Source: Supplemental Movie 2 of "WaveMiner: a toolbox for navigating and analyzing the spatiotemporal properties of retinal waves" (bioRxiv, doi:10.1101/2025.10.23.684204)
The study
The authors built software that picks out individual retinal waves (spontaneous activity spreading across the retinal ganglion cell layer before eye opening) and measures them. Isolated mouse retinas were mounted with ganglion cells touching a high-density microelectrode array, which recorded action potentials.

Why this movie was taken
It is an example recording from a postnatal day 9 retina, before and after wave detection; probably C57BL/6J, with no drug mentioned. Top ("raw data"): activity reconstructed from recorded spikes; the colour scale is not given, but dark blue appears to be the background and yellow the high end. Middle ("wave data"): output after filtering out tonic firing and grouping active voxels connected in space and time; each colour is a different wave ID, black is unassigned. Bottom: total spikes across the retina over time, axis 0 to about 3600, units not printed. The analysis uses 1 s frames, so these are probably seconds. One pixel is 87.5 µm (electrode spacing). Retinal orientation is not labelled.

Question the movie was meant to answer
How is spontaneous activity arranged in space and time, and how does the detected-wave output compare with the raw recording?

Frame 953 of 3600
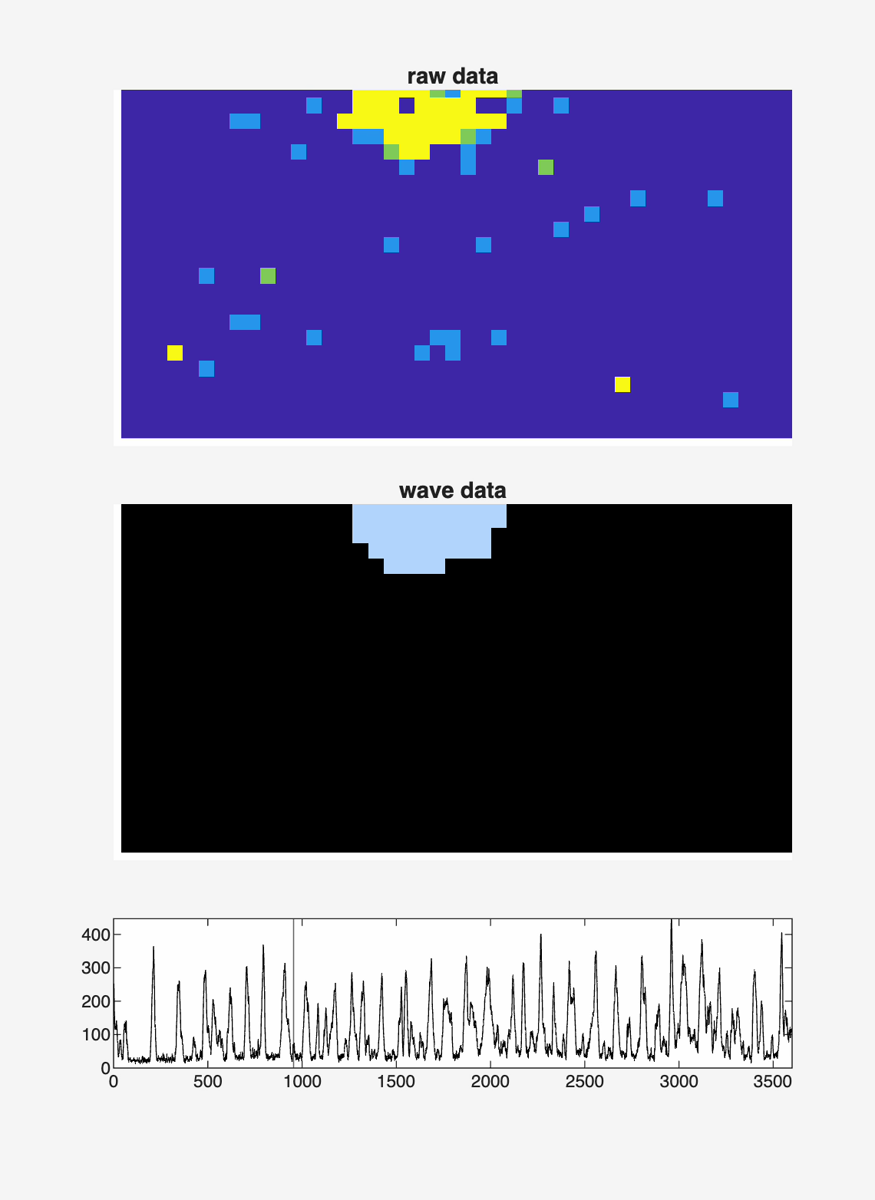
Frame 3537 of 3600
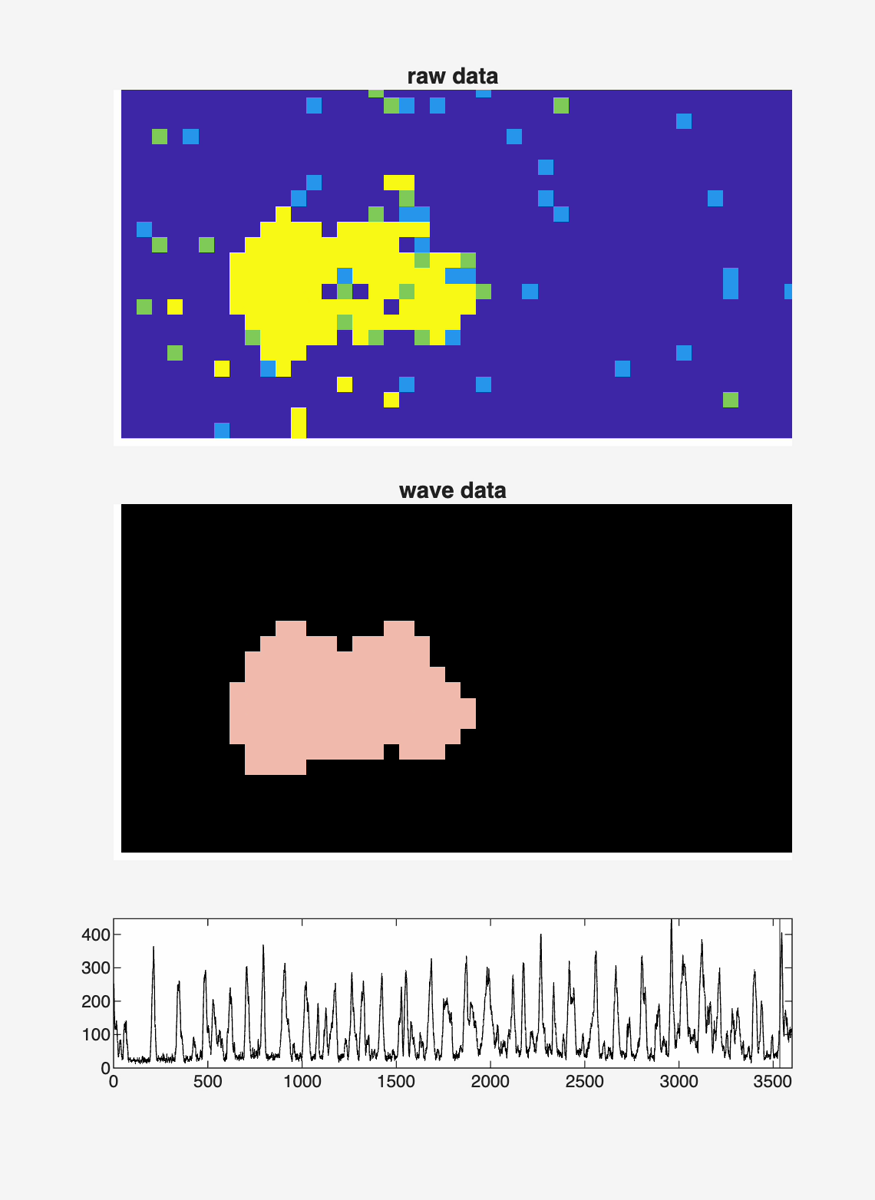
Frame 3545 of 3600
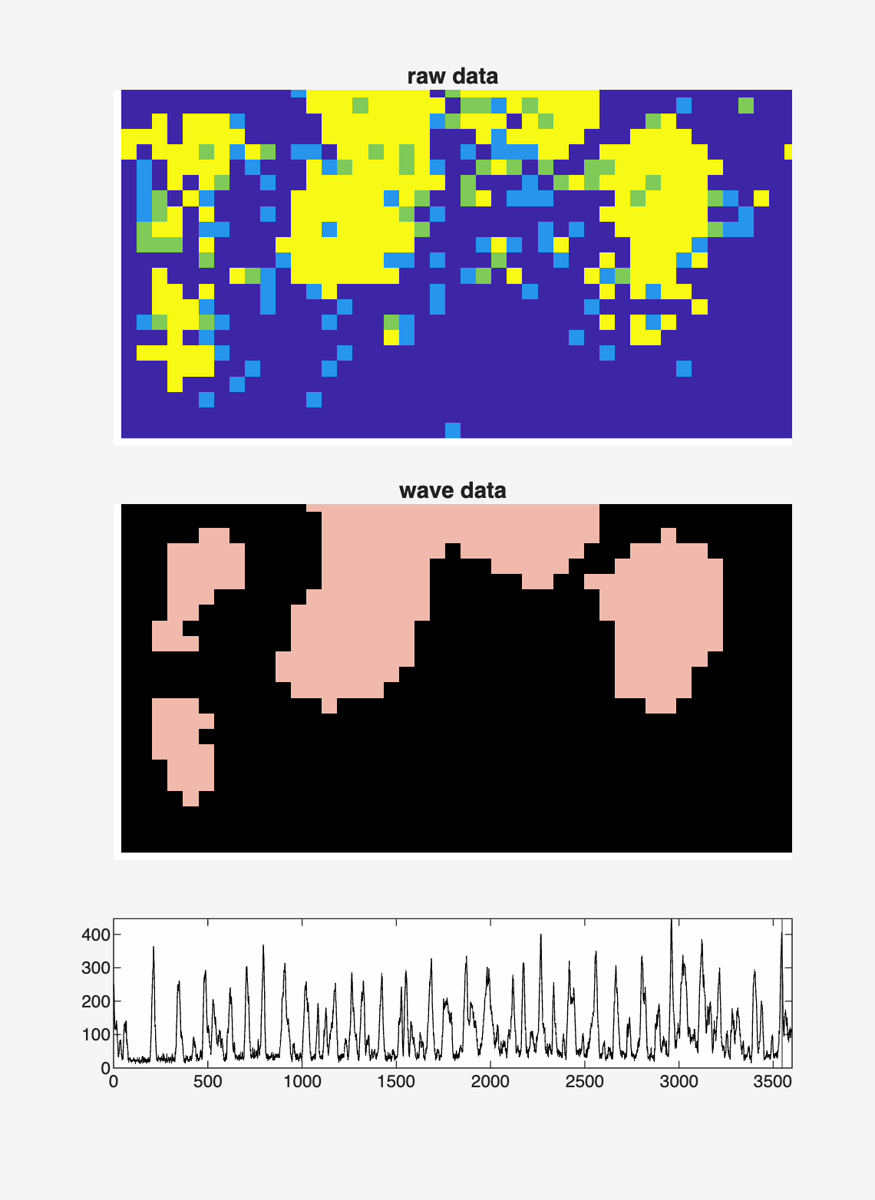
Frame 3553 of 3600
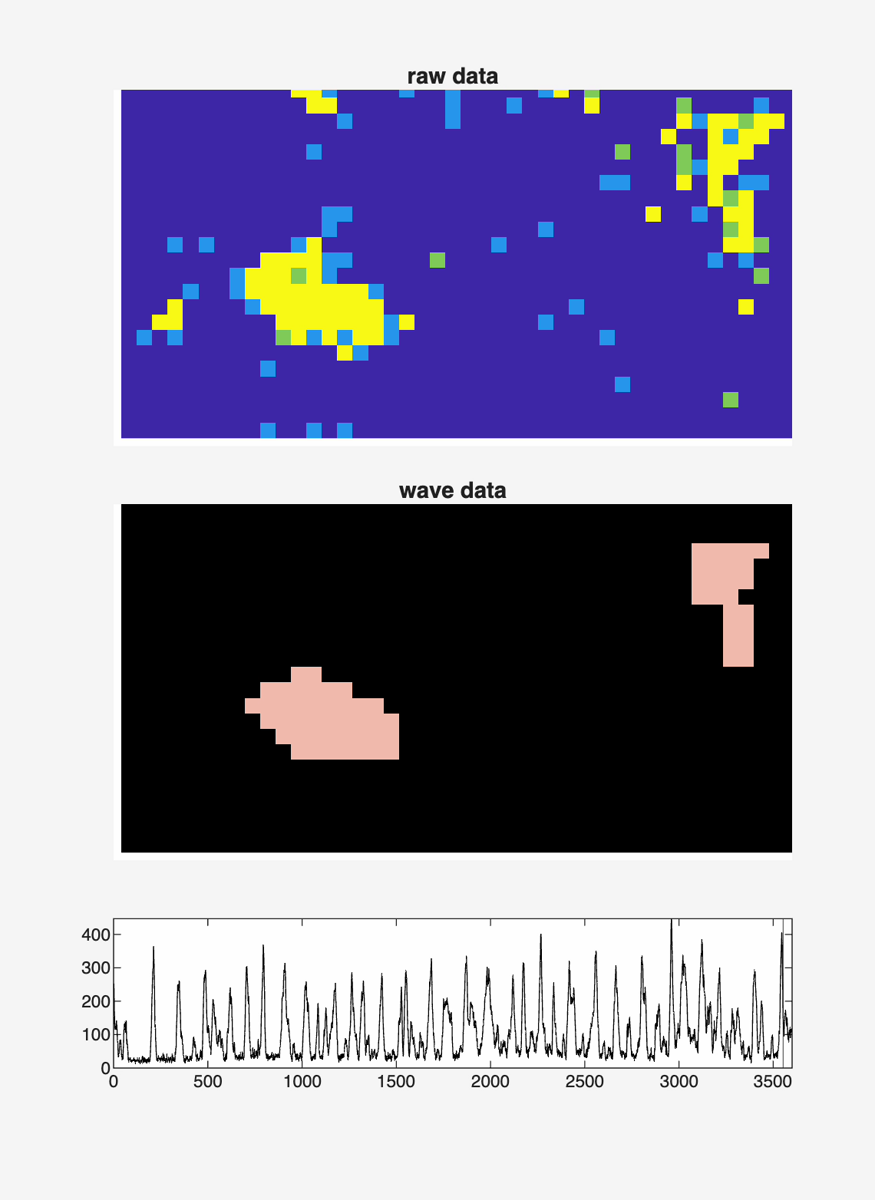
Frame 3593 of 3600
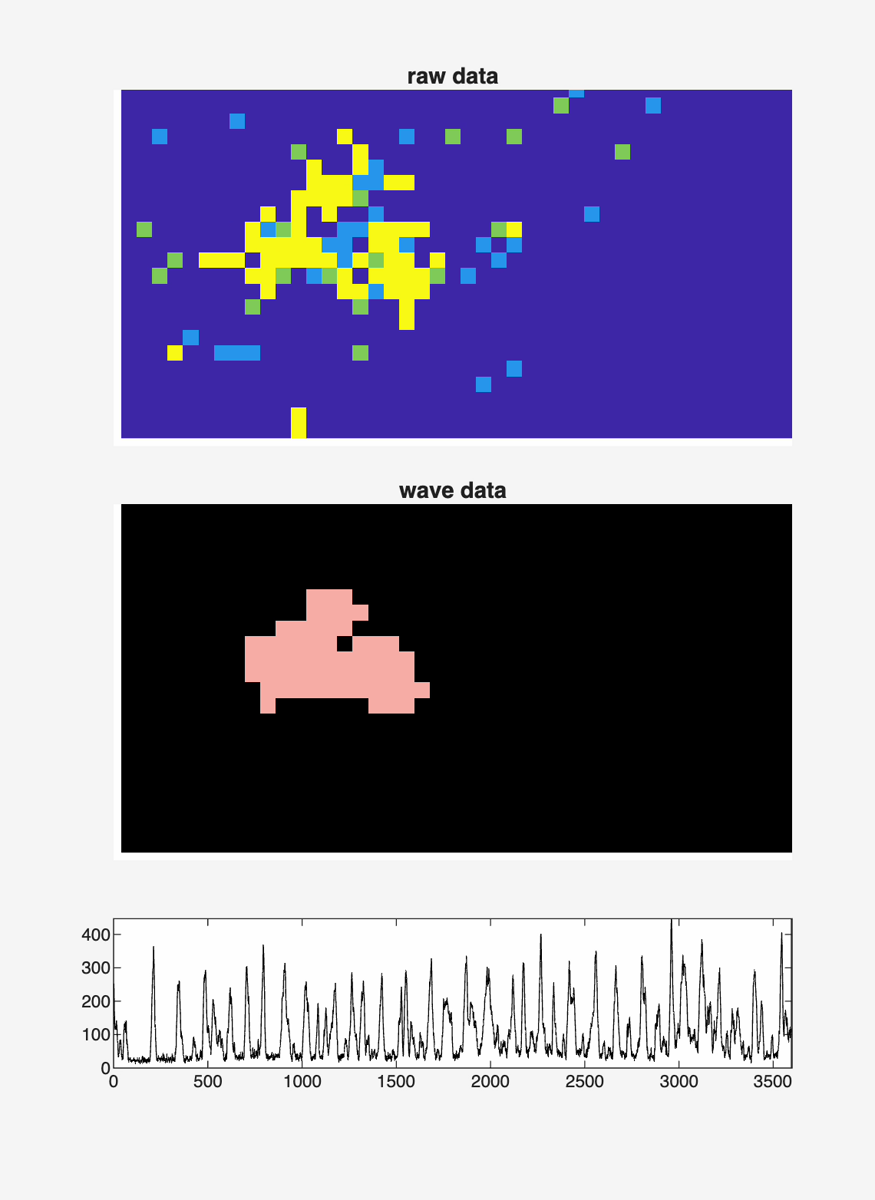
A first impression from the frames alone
Retina is re-invaded within about 12 s, and the returning patch outlives the first pass. At 3537 a patch about 1.4 by 0.9 mm fires. By 3545 it has hollowed out and a new limb reaches from the long edge back into it. At 3553 a patch from that limb still fires where the wave began. The cluster beyond the nerve head also refires about 12 s after its own burst. The roughly 30 s absolute refractory period of a cholinergic wave model (PMC4256014) would not allow this if the same cells fired. Possible explanations are short or patchy refractoriness at the P9 handover to glutamate, a free wave end curling back, re-entry through unrecorded retina, or two alternating sets of cells. Electrode maps cannot tell these apart.

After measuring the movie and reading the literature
A retinal wave comes back within 18 seconds
In one 9-day-old mouse retina, 62 of 112 recording sites in a patch that had just fired went quiet and fired again 12 to 18 seconds later, probably because a broken wave turned back, although a second wave starting nearby has not been ruled out.

Retinal waves usually leave tissue that does not fire again for tens of seconds. Did a wave in this P9 retina re-enter tissue it had just crossed?

What cannot be tested comes first: the decoded movie has one frame every 6 s and pooled electrodes, so neither a turning tip nor same-cell refiring can be checked.

At electrode level the return is real. A patch of 112 cells fired at 3535. By 3541 the wave was two crescents around a hollow. A limb then ran back in, and by 3553 62 of the 112 cells had gone on, off and on again, 28 of them contiguously by 3547. Raw electrodes and the authors' mask agree.

The first reader needs three corrections. The burst began beyond the silent, probable nerve-head zone. The 3553 'patch' is a moving front: 34 of its 38 cells had been off. And the other return, 36 of 39 cells across 3529/3535/3541, carries two wave IDs: a second wave over a weak event, not re-entry.

The recording as a whole shows refractoriness. The median interval is 102 s and refiring is unlikely for about 40 s. Large 12 s returns occur in 3 of 598 frame triples, below the 2.7% expected from unrelated frames; two belong to this episode. Slower revisiting under one ID occurs in 18 of 37 large waves, not in 19.

The best account, about even odds, is a broken front turning into partly recovered tissue. The refired cells needed 93-103 um/s from the crescents, which 21% of 352 advances in this movie reach; top-edge entry needs 190, which 1.4% reach. Against it, the 3535 patch lies so far from earlier activity (221 um/s) that a separate start probably occurred in the same episode, so a further one is a serious rival. The needed speed is well above the source's average, though below its mean top speed (Fig. S2). No full circuit is seen.

Movie 3 (P12) does not support the reading: quick returns there are mostly between wave IDs and no more frequent than chance.

The 30 s refractory period is from a cholinergic model that itself yields spirals when recovery is fast; another model makes refractoriness graded. The source, all eight figures opened, does not describe or plot re-entry. Its interval, between starts of unique waves, would appear to omit second passes within one ID.

Left as new: one candidate event. Mechanism, transmitter and cell identity are untested. The next step is a 1 s phase map and sorted units for this event, from the authors' spike data.

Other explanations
1. A second, independent start merged by the flood-fill rule (about 30%). For: unique waves are any voxels connected in x, y, t; the left zone is among the most active (0.13-0.18 of frames); the 221 um/s jump to the 3535 patch suggests multiple starts; return (b) carries two IDs. Against: the limb is within reach of the recorded crescents.

2. Entry from unrecorded retina at the top edge (about 8%). For: the limb touches that edge at 3547. Against: about 190 um/s is needed, reached by 1.4% of advances. Not excluded.

3. Different cells on each pass under the same electrodes, as the main cause (about 10%; can coexist with the others). For: pooled, saturating display. Against, weakly: 19 single electrodes reach the top level on both passes.

4. Display or smoothing artefact (under 3%): raw electrodes, smoothed maps and wave mask agree.

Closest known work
Nearest: PMC4256014 (passages opened), a cholinergic wave model with an absolute refractory period of about 30 s that also gives rotating spirals when recovery is fast relative to front speed. Same: re-entry as a retinal wave regime. Differs: simulation, stage II. It does not forbid a 12-18 s return at P9.

PMC2098868 (passages opened): activity-dependent, graded refractoriness; mouse intervals 83.6 +/- 32.3 s. Differs: model, stresses non-repeating waves.

PMC7759856 (passages opened): P8-P14 starburst cells show glutamate-driven single and double depolarisations. Differs: single cells, no spatial return.

PMC4861735 (term search only): no passage on re-entry found.

Clustered stage III waves (Blankenship 2009; Kerschensteiner and Wong 2008) recalled from memory, not opened.

Left as new: one electrode-level candidate for partial re-entry in a P9 mouse retina. Eight searches of titles and abstracts found no tracked example.

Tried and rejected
Smoothing or flicker: rejected. Short refractoriness everywhere: rejected; 12 s returns are rarer than with unrelated frames. A patch that keeps firing: rejected, 34 of 38 cells. Sustained rotor: not supported; nothing above threshold at 3583, then a new ID at 3589. Return (b) as re-entry: rejected, different wave IDs. Movie 3 as a repeat of re-entry: withdrawn, returns not above chance and mostly between IDs. Embryonic Movie 4 as negative control: dropped, time unit unknown. Frames 3537 and 3545 were not kept and could not be decoded.

